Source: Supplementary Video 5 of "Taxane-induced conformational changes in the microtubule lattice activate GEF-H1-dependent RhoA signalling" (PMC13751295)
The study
The authors ask whether taxanes, cancer drugs that stabilise microtubules, affect non-dividing (interphase) cells through RhoA, a small GTPase that controls actin and contractility. They combine cultured cells with purified proteins.

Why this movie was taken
It is one of a set of live-cell actin movies in several cell lines, with a matching DMSO (solvent) movie as control. It shows human HT1080 fibrosarcoma cells transiently transfected with F-tractin-mStayGold, a fluorescent marker of filamentous actin. Single panel, spinning disc microscopy, shown in inverted grey, so darker means more marker signal. Cells were imaged for 10 min, then 10 µM paclitaxel was added and imaging went on for 1 h. The pink border and '+PTX' label mark the time after addition. One image per minute, 71 frames; printed clock in hh:mm, 00:00 to 01:10. Scale bar 20 µm. Whether these cells were serum-starved is not stated for this movie.

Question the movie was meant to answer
Does adding paclitaxel change cell shape or the organisation of filamentous actin, and if so how, where and when?

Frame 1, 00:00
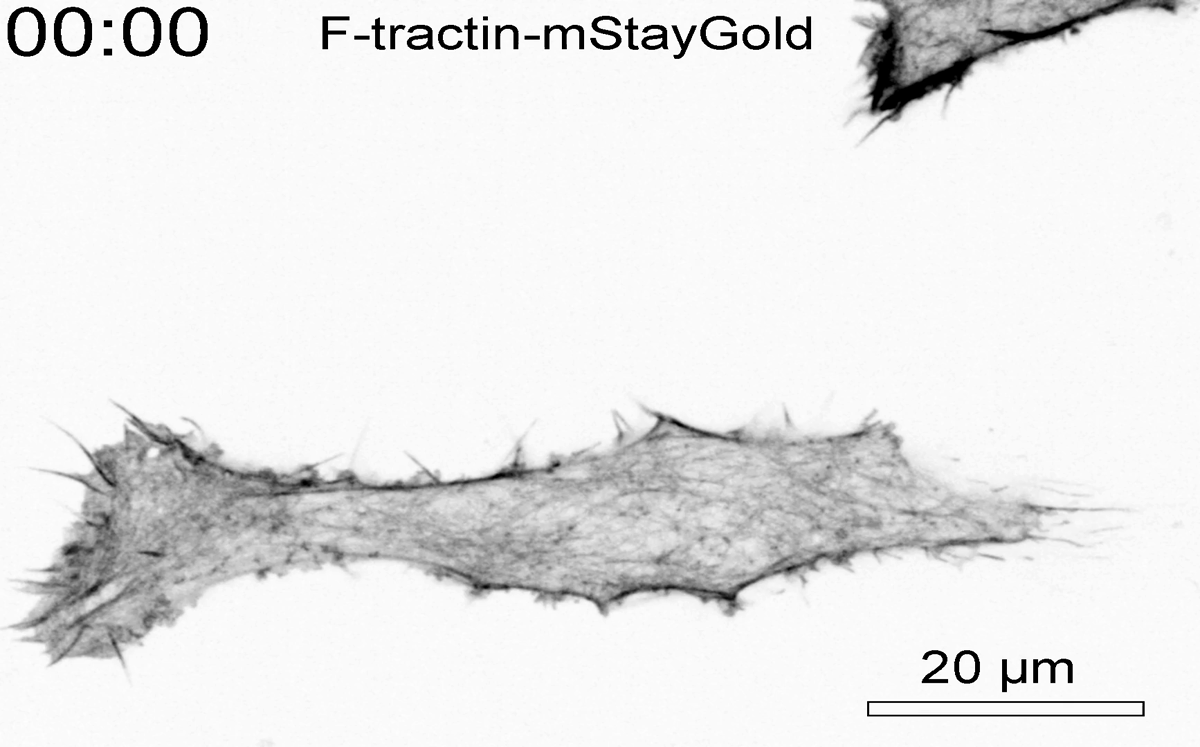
This fibrosarcoma cell is in its untreated state: strongly elongated, about 80 µm long, and apparently polarised, with little sign of strong contraction. F-tractin binds filamentous actin, so it reports where filaments are concentrated, but not myosin, microtubules or RhoA activity. One end spreads into a fan with a ragged margin and spiky bundles, probably a lamella with filopodia or microspikes. The other narrows to fine threads that look like retraction fibres, which would make it the rear, although direction cannot be judged from one frame. Between them, actin cables line inward-curving edges that span pointed corners, as expected where cortical tension pulls between adhesions. The cell body holds a fine, mostly lengthwise mesh with few thick stress fibres, leaving room for a contractile response to show. A neighbour, only partly in view, has denser actin at its tip.

In other cells, RhoA drives actin bundling through formins and contraction through ROCK and myosin II. Microtubules help to maintain elongated shape and can hold the RhoA activator GEF-H1 inactive; depolymerising them releases it. Paclitaxel instead stabilises microtubules, so its effect on RhoA is less obvious. The next 10 minutes give this cell's own baseline for shape, protrusion and actin bundling.

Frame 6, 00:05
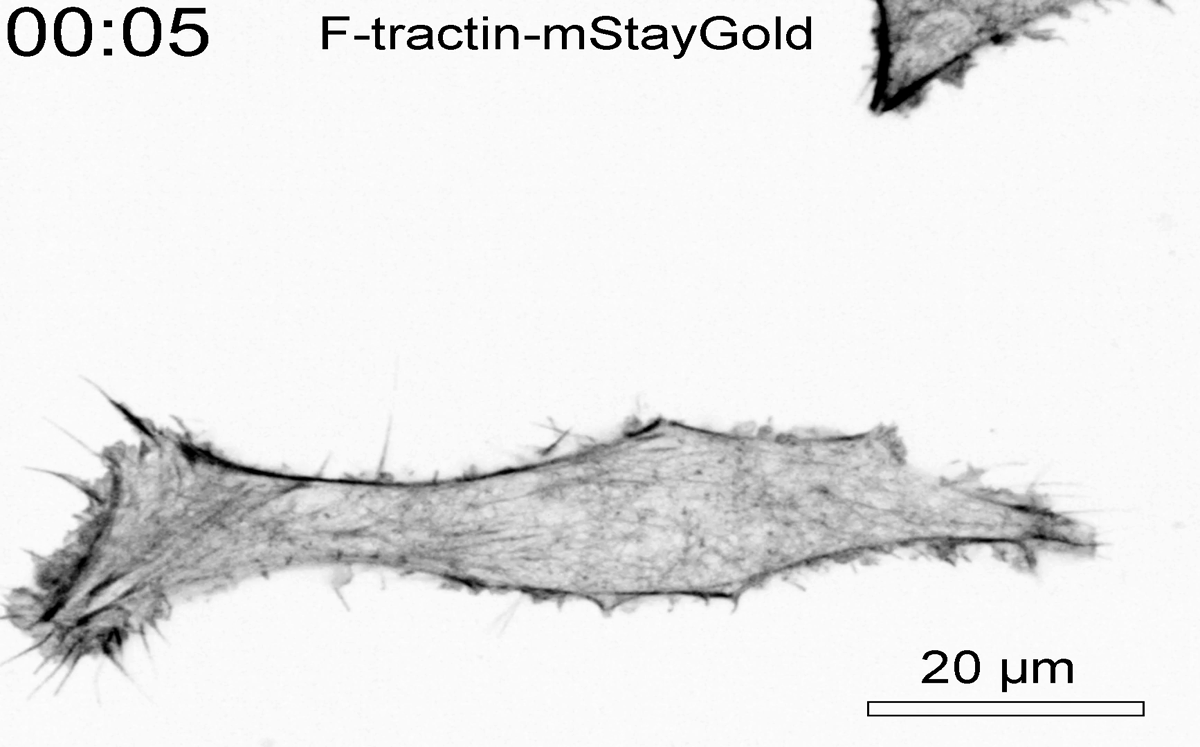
Without any drug, the cell is already bundling actin along its edges while its overall length and outline hold nearly steady. In the fan, filaments gather into a curved bundle just behind the margin, faint by 00:02 and distinct by 00:05, with small ruffles and spikes still turning over in front of it. The cable along the adjoining concave edge also thickens progressively. Such arcs and edge cables form in other cells when myosin II gathers lamellar filaments between adhesions, so local tension is probably rising here, though F-tractin cannot show myosin.

The narrow end corrects my earlier reading of it as the likely rear: from 00:03 its tip becomes rich in actin, and by 00:05 it has advanced about 4 µm over the region of the thin threads. Both ends are therefore active, and polarity is unsettled.

The central mesh stays fine. Any paclitaxel effect must exceed this spontaneous edge bundling, for example by spreading inward or shortening the cell.

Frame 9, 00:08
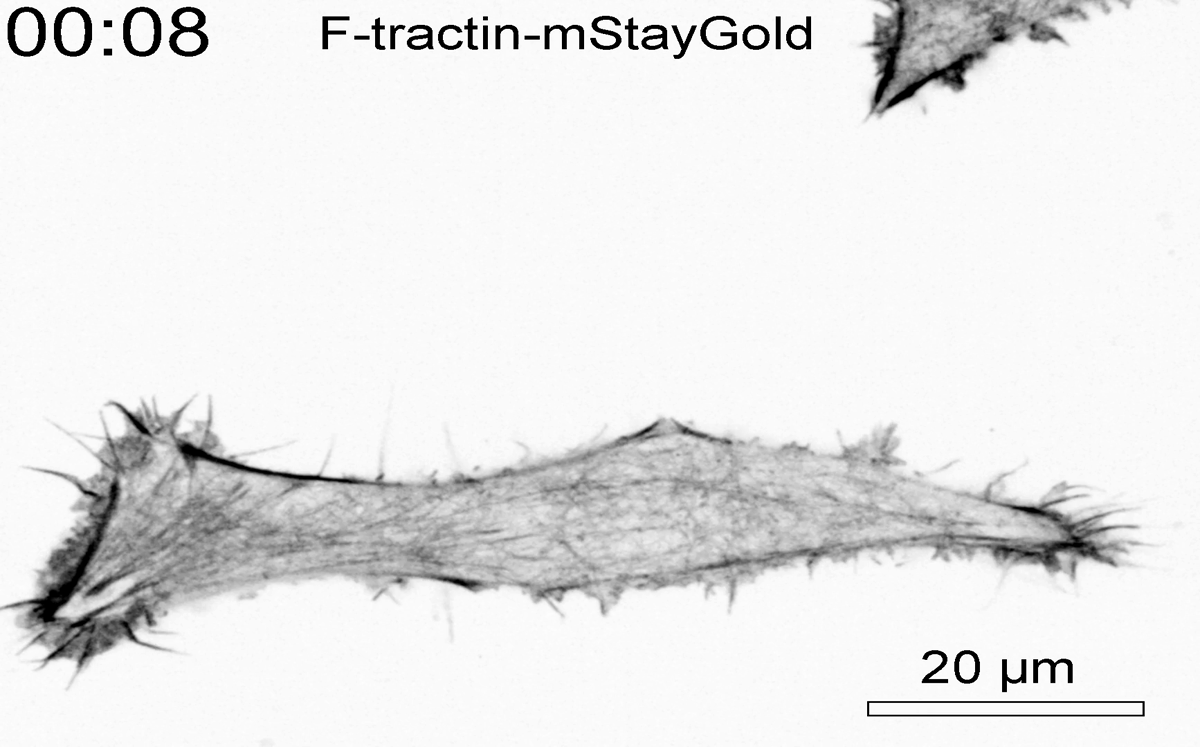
Still without drug, the cell is remodelling its edges in both directions, so my earlier reading of tension steadily building there needs softening: the bundling fluctuates. The arc behind the fan margin stays dense, but the cable along the adjoining concave edge shortens from its far end, and the cables between the body's corners thin or fade. As they do, two corners nearer the narrow end are drawn in and the body there slims by about 2 µm, leaving small leafy or spiky actin protrusions outside the new edge. Adhesions at those corners probably weakened, removing the anchors that kept the cables taut, though adhesions are not labelled.

The narrow tip keeps creeping forward, by about 2 µm in these three minutes, which is slower than before. It concentrates actin by 00:06, then carries a crown of spikes, probably filopodia, by 00:07 to 00:08. Fresh spikes also appear at one corner of the fan.

Overall length grows only slightly and the interior stays a fine, lengthwise mesh, so slow tip advance, local edge changes and slight narrowing belong to this cell's baseline.

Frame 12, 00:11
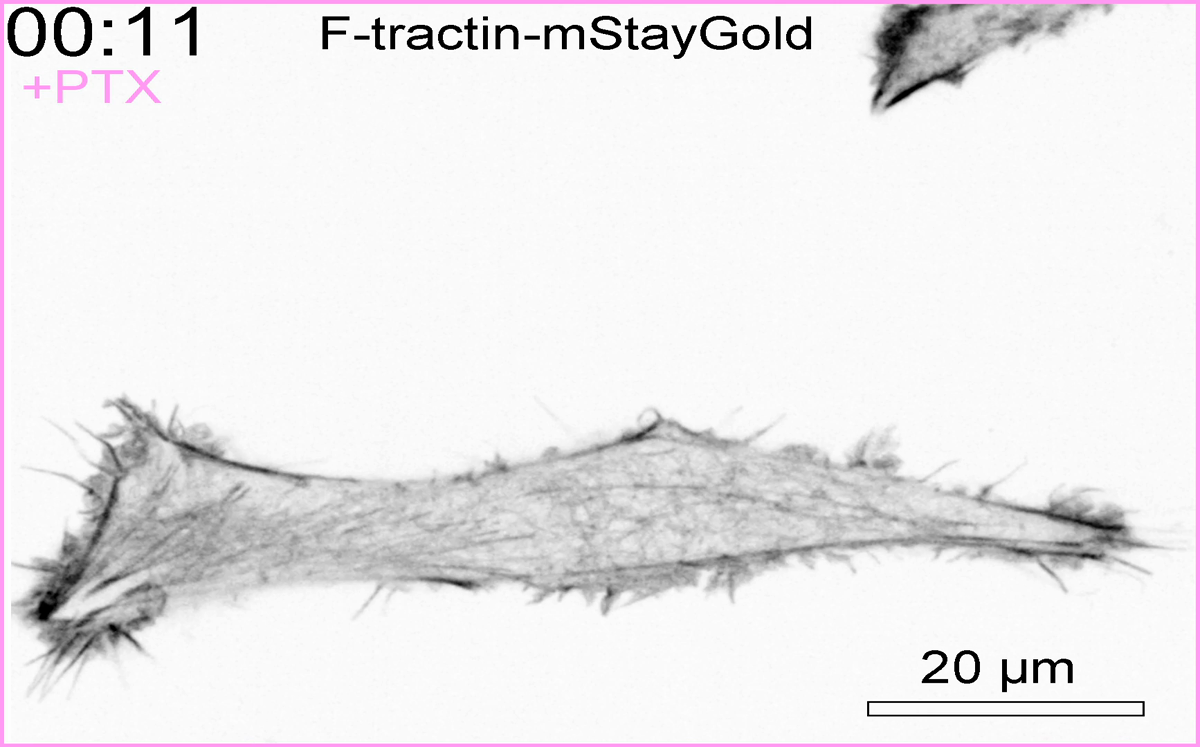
The cell finishes its baseline still elongated, with its narrow tip advancing only slowly, and paclitaxel has now been present for a minute at most. The tip gains no more than about 1 µm by 00:10, as thin actin-rich sheet fills in between its spikes, probably driven by polymerisation behind them. Small leafy protrusions also keep turning over along both flanks before the drug, while the fan stays in place with its arc dense through 00:10.

In the first frame with drug, the arc and the cable on the concave edge look abruptly paler, but so do the cell body and the neighbour. The cell in the paper's DMSO movie also pales abruptly when solvent is added, and its interior blurs, so a shift of focus during addition is the likeliest explanation rather than filament loss. A very fast actin change cannot be excluded from one frame. Outline and lengthwise mesh are otherwise preserved, with no visible contraction. Paclitaxel may already be reaching microtubules, but this marker cannot show that.

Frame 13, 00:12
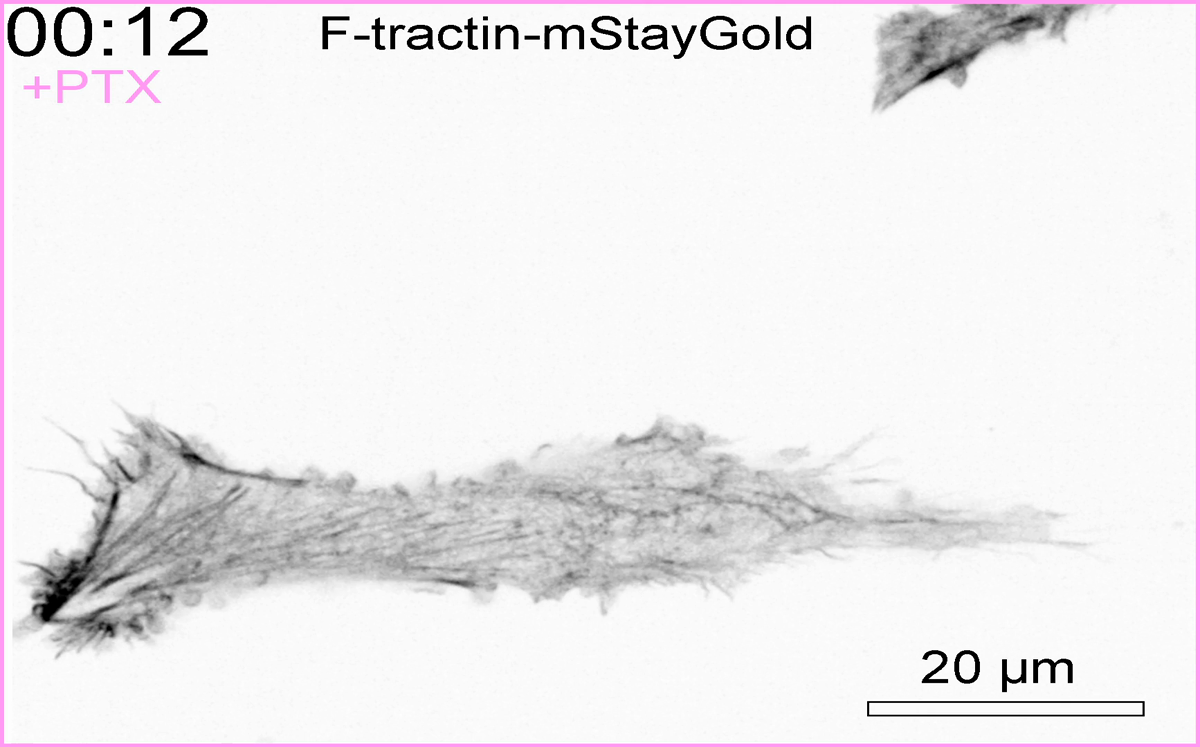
Within about two minutes of paclitaxel, the cell begins to pull in, probably through a rapid rise in actomyosin contractility. The narrow end, which was creeping forward before the drug, withdraws by about 5–6 µm in one minute. Its two edge cables and actin-rich tip largely disappear, and the adjoining body edge draws inward, leaving thin threads and isolated spikes outside it that look like retraction fibres. Small rounded bumps, probably blebs, line both flanks, consistent with cortical pressure pushing membrane out.

Inside, lengthwise filaments persist and converge where the body meets the thin process, and oblique bundles sharpen in the fan, which stays anchored. Total marker signal in this plane falls, so filaments may be lost at the narrow end as well as regrouped elsewhere; defocus alone would not explain the retraction.

The neighbour also loses its dense tip and much of its edge cable. RhoA activation would fit, but F-tractin does not report it. In the paper's DMSO movie a cell of this line neither shortens nor blebs in the minutes after solvent, so disturbance from the addition alone is less likely, although that is one cell.

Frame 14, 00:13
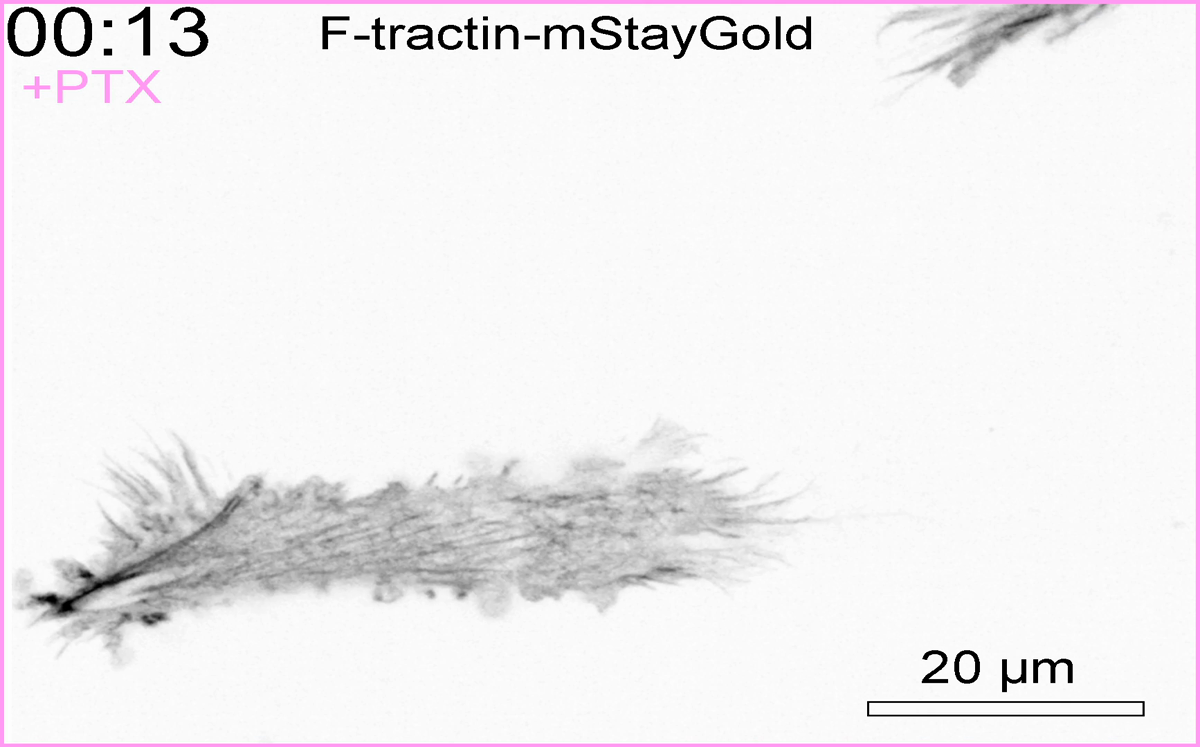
Contraction now overpowers the cell's anchors at both ends. The narrow process, which had withdrawn about 5 µm in the previous minute, collapses by roughly another 20 µm, leaving a blunt end fringed with spikes and one long faint thread, probably retraction fibres still stuck to the substrate. Such speed, far above the baseline edge movements, suggests elastic recoil as adhesions let go under myosin-driven tension, rather than actin disassembly alone.

My note that the fan stays anchored no longer holds: its upper corner is pulled in by several micrometres, leaving a row of spikes outside. The opposite corner holds, and a long, straighter actin cable now runs from it to the retracted flank, as expected for a bundle under load. Larger rounded bumps, probably blebs, along the flanks support raised cortical pressure.

Lengthwise filaments persist within the shortened body, and the neighbour retracts too, so the response is shared. RhoA remains a plausible but unseen driver.

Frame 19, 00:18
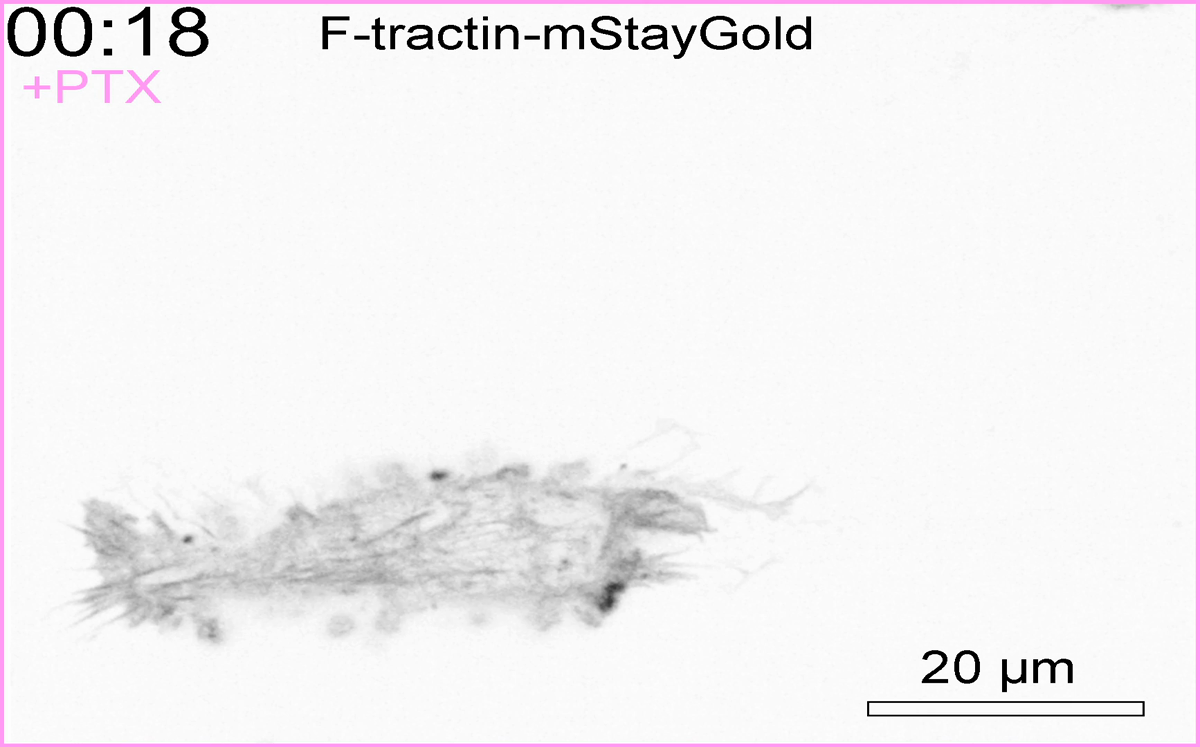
The cell passes from rapid collapse to a shorter, actively blebbing state. By 00:15 the formerly anchored fan corner gives way, retracting about 5 µm and leaving spikes outside, while the body margin at the opposite end recoils by a similar distance. The long cable shortens by 00:14 and disappears with its anchor, so it was probably a transient bundle held under load.

After 00:15 the main body shortens little, suggesting that contraction now roughly balances the remaining adhesions and internal resistance. Contractility probably stays high: rounded protrusions keep changing along both flanks, some pale and swollen, others small and actin-dense, consistent with blebs expanding and then rebuilding cortex. The interior becomes a looser mesh without thick stress fibres, although its paleness may partly reflect the cell lifting out of focus.

From 00:17 a leafy, actin-rich sheet extends several micrometres from the blunt end, and a smaller one forms at the fan end by 00:18. Protrusive actin assembly therefore persists alongside contraction. The neighbour has almost withdrawn from view.

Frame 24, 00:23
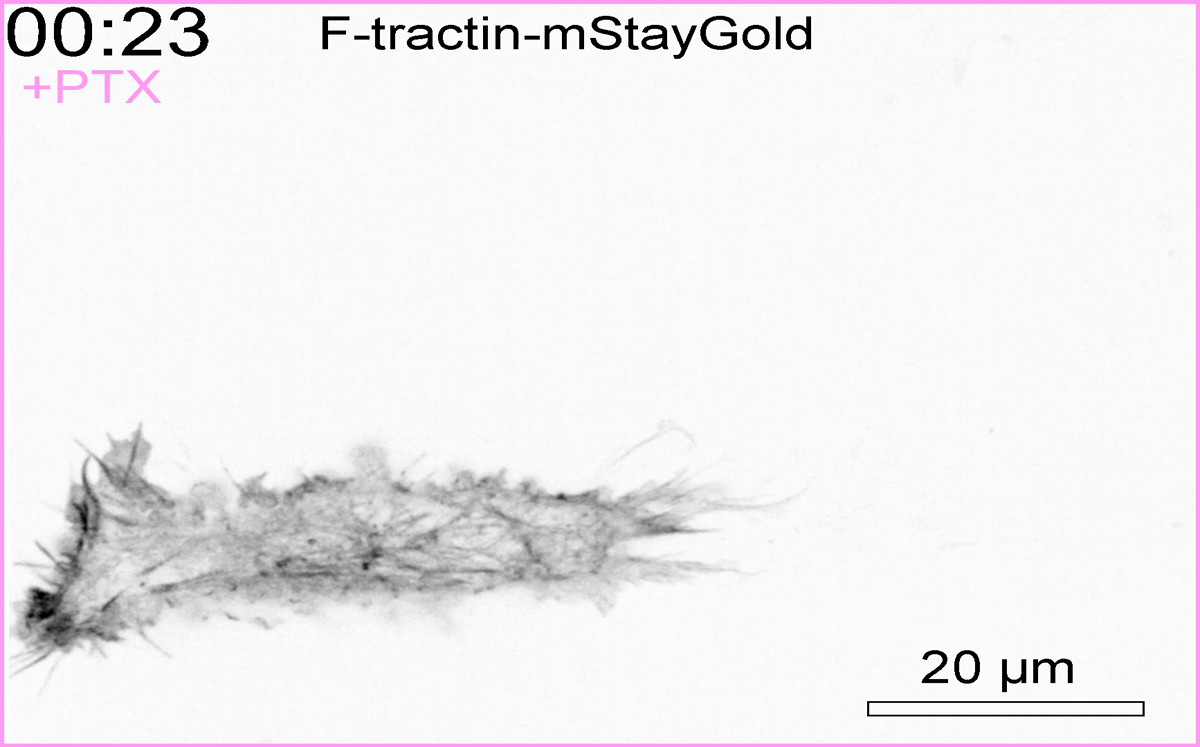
The cell is reorganising around a dominant front while staying contractile. Its fan end, which had collapsed, spreads again: the margin advances about 4 µm, and its width grows by roughly half as spiky sheets push out at both corners. From 00:21 an actin arc condenses behind the margin, and by 00:23 one corner is densely filled. This resembles the pre-drug fan, so protrusion and adhesion have probably been rebuilt here under sustained tension.

The blunt end fares differently. It gathers actin into a spiky crown between 00:20 and 00:22, then loses this abruptly by 00:23 as the body margin draws back about 5 µm, leaving long spikes, probably retraction fibres. The cell therefore redistributes toward the fan rather than regaining its former length.

Flank blebs persist but look smaller and fewer by 00:23, suggesting pressure is easing or the cortex is re-attaching. Lengthwise and oblique interior bundles sharpen, probably through renewed bundling, although re-flattening into focus could contribute.

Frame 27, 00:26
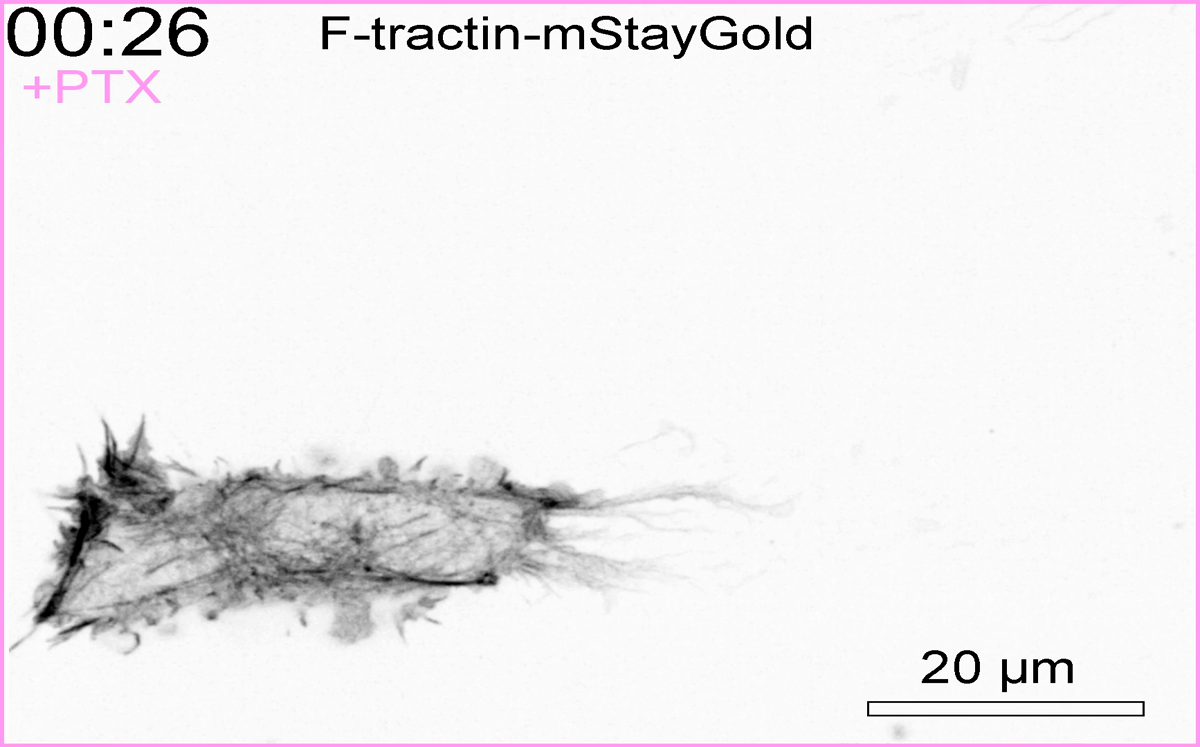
The cell shifts from rebuilding its front to bundling actin under load, so contractility is probably still high about 15 minutes after paclitaxel. In the fan, the patchy arc and dense corner of 00:23 resolve by 00:25 into one thick, nearly straight cable spanning the two corners. The fan stops advancing, and its forward spikes shorten, as expected when myosin II gathers and aligns protrusive filaments between adhesions.

The opposite end keeps yielding: its body margin withdraws by another 5 µm or so, leaving long, thin retraction fibres. By 00:26 thick bundles line both flanks, one ending in a dense spot at the retracted end, probably an adhesion bearing load. They enclose an oval of sparser mesh, perhaps beneath the nucleus. Better focus may darken everything, but would not create new straight cables.

Rounded blebs keep appearing along both flanks, some larger again, so my suggestion that pressure was easing was premature. Sustained RhoA–ROCK signalling would fit, but remains unmeasured here.

